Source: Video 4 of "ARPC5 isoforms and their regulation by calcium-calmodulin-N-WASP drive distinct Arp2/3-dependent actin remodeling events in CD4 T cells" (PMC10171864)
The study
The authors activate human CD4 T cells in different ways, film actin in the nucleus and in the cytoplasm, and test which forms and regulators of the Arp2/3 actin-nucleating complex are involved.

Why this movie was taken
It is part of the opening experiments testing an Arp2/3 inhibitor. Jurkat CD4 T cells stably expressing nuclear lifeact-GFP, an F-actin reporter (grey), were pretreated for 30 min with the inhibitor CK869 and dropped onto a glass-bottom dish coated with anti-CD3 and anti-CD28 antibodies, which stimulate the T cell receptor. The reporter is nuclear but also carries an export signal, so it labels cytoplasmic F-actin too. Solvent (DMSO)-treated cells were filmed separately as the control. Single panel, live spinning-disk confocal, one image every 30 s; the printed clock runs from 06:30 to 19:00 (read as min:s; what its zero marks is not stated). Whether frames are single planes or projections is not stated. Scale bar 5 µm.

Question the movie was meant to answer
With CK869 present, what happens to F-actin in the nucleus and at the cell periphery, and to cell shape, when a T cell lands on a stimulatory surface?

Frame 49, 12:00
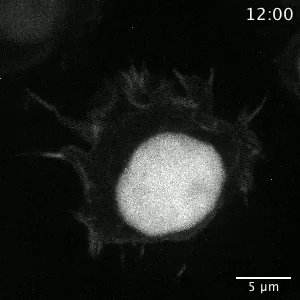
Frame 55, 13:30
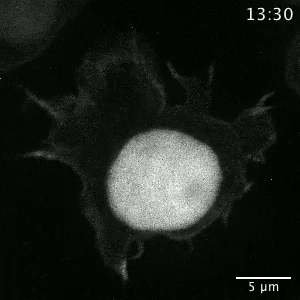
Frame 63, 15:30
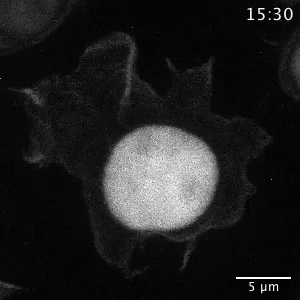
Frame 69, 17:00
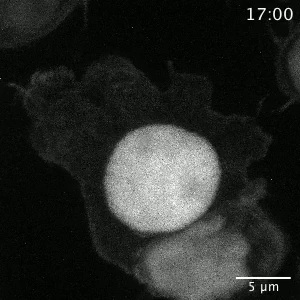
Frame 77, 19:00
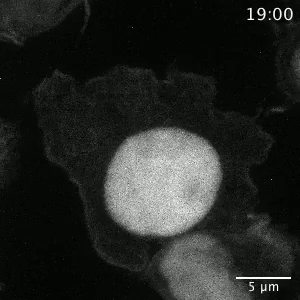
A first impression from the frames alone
One lobe flank condenses its F-actin into a straight cable that sweeps inward while lamella occupies the space outside it, then vanishes. Seen: the lobe's diffuse curved F-actin margin at 13:30 becomes one nearly straight, sharply bounded cable by 14:00. This is the strongest cytoplasmic F-actin structure in the movie. The base and middle swing inward by about 2-3.5 µm while the outer end hardly moves. Thin lamella lies outside it from 14:30, and the cable is largely gone by 16:30. Known: myosin II can bundle and tension formin-built filaments, and retrograde flow can carry arcs inward; a membrane fold would also concentrate reporter. Inference: with branching restricted, a lobe may resolve its edge into a contractile chord pivoting on a fixed outer end instead of holding a dendritic band. The notes leave bundle versus fold open, and also why only one flank does this.

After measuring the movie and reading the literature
A cell's edge tightens, swings inward, fades
In the one immune cell filmed on glass with an actin-branching blocker, one side of a protrusion gathered into a bright straight ridge that swung inward over about two minutes and faded; the one untreated control cell also made a brief ridge of similar size, though no swing was seen there, so this may be ordinary folding or bundling of the edge.

What is untested comes first. No height, membrane or myosin signal exists here, and there is one cell per condition, so neither contraction nor a drug effect can be shown or excluded.

The event itself is real, once in the one CK869-treated cell. While the cell spreads, the flank of its largest lobe changes from a diffuse curved margin (frame 55) to a straight ridge 8.2 µm long one time point later. The ridge sharpens to about 0.5 µm width, turns inward mostly 7-9 degrees every 30 s about its outer end, and is nearly gone two and a half minutes after it appeared. An automatic detector finds it too. The nucleus hardly moves and its brightness is steady, so drift and bleaching do not explain it.

Two details need correcting. The outer half of the ridge is the cell's free edge, with background directly outside; lamella lies outside only the inner part. And the spikes on the left edge are brighter, although shorter.

The ridge peak rises 2.6-fold while summed signal around it changes by -5 to +18%, depending on the box. Gathering of actin already there, by folding or bundling, must account for most of it, with some new assembly possible.

The one control cell also condenses a long ridge, at frame 51, about 8 µm by hand, with 6.2 µm of it found automatically. This weakens the idea that blocking branching is needed to make one. But the match is partial: the control ridge lasts one time point, is more bent, was not seen to sweep, and appears as its lobe shrinks and loses signal.

I judge a peripheral ruffle most likely (45%): a loosely attached edge folds back, looks like a line when upright, moves inward and fades, as a review describes. Against this, Arp2/3 loss abolishes ruffles in fibroblasts. The main rival is an arc made from edge spikes (30%): the base moves about 1 µm/min in most steps, near arcs in B cells, where CK-666 increases arcs, and swinging filopodia become myosin-coated arcs in melanoma cells.

The source paper uses this movie only for the loss of nuclear actin and the ring, and the figures opened show stills without this event. It is unreported there, but a further case of a known kind of edge behaviour. Counting long ridges and their sweep in many treated and control cells would decide whether the drug matters.

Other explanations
1. Bundle or arc: a tip spike (frame 55) and edge actin merge into a bundle that swings inward. For: straightness, pivot, base moving about 1 µm/min in most steps, near B-cell arcs at 1.07 µm/min; lateral filopodia becoming myosin-coated arcs in B16F1 cells. Against: no myosin marker; no belt of arcs joined. 30%.
2. Fold stiffened by a bundle or spike. For: tip spike plus rim curling. Cannot be separated. 15%.
3. Chord caused by Arp2/3 restriction (the first reader's idea). For: only the CK869 ridge (1 of 1) was seen to last and sweep, and the whole control ridge is more bent (1.4 against 0.2-0.4 µm). Against: 1 of 1 control cell also condenses a long ridge. One cell each cannot decide. 8%.
4. Artefact: drift, bleaching, duplicated frames or compression. Excluded by checks. About 2%.

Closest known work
Nearest: PMC11507850 (opened), review: linear ruffles form within 1 min and fold backward; ruffles move to the cell body and fade. Same path and time scale; differs in cell type and inhibitor.
PMC2910478 (opened), B16F1 cells: lateral filopodia swing, merge, gain myosin II and become arcs. Same geometry, but with a myosin marker and another cell type.
PMC9142150 (opened), B-cell synapse: mDia1 filaments from edge spikes form myosin arcs, increased by CK-666. Similar speed; differs as a standing belt.
PMC7882613 (opened): Arp3 loss gives filopodia, concave edges and no ruffles; no sweeping ridge in the passages read.
PMC12752515 (opened): retracting lamellipodial ruffles with RhoA activity in MDA-MB-231 cells.
PMC5560663, PMC4167701, PMC7296148: search only, not opened.
Left as new: one example in a CK869-treated Jurkat cell of a straight edge ridge turning about its outer end.

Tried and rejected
Drift, bleaching and duplicated frames as causes. My first statement that flank signal rises only 4% was too strong: five boxes give -5 to +18%. Hand-placed ridge ends in the control were checked with an automatic detector, which also picks up spikes, rings and nuclear rims, so its raw counts were not used as a frequency. Conservation in the control fails: signal falls as the lobe shrinks, so the two ridges need not form the same way. Line width cannot separate fold from bundle. No T-cell paper describing this event was found in eight searches.

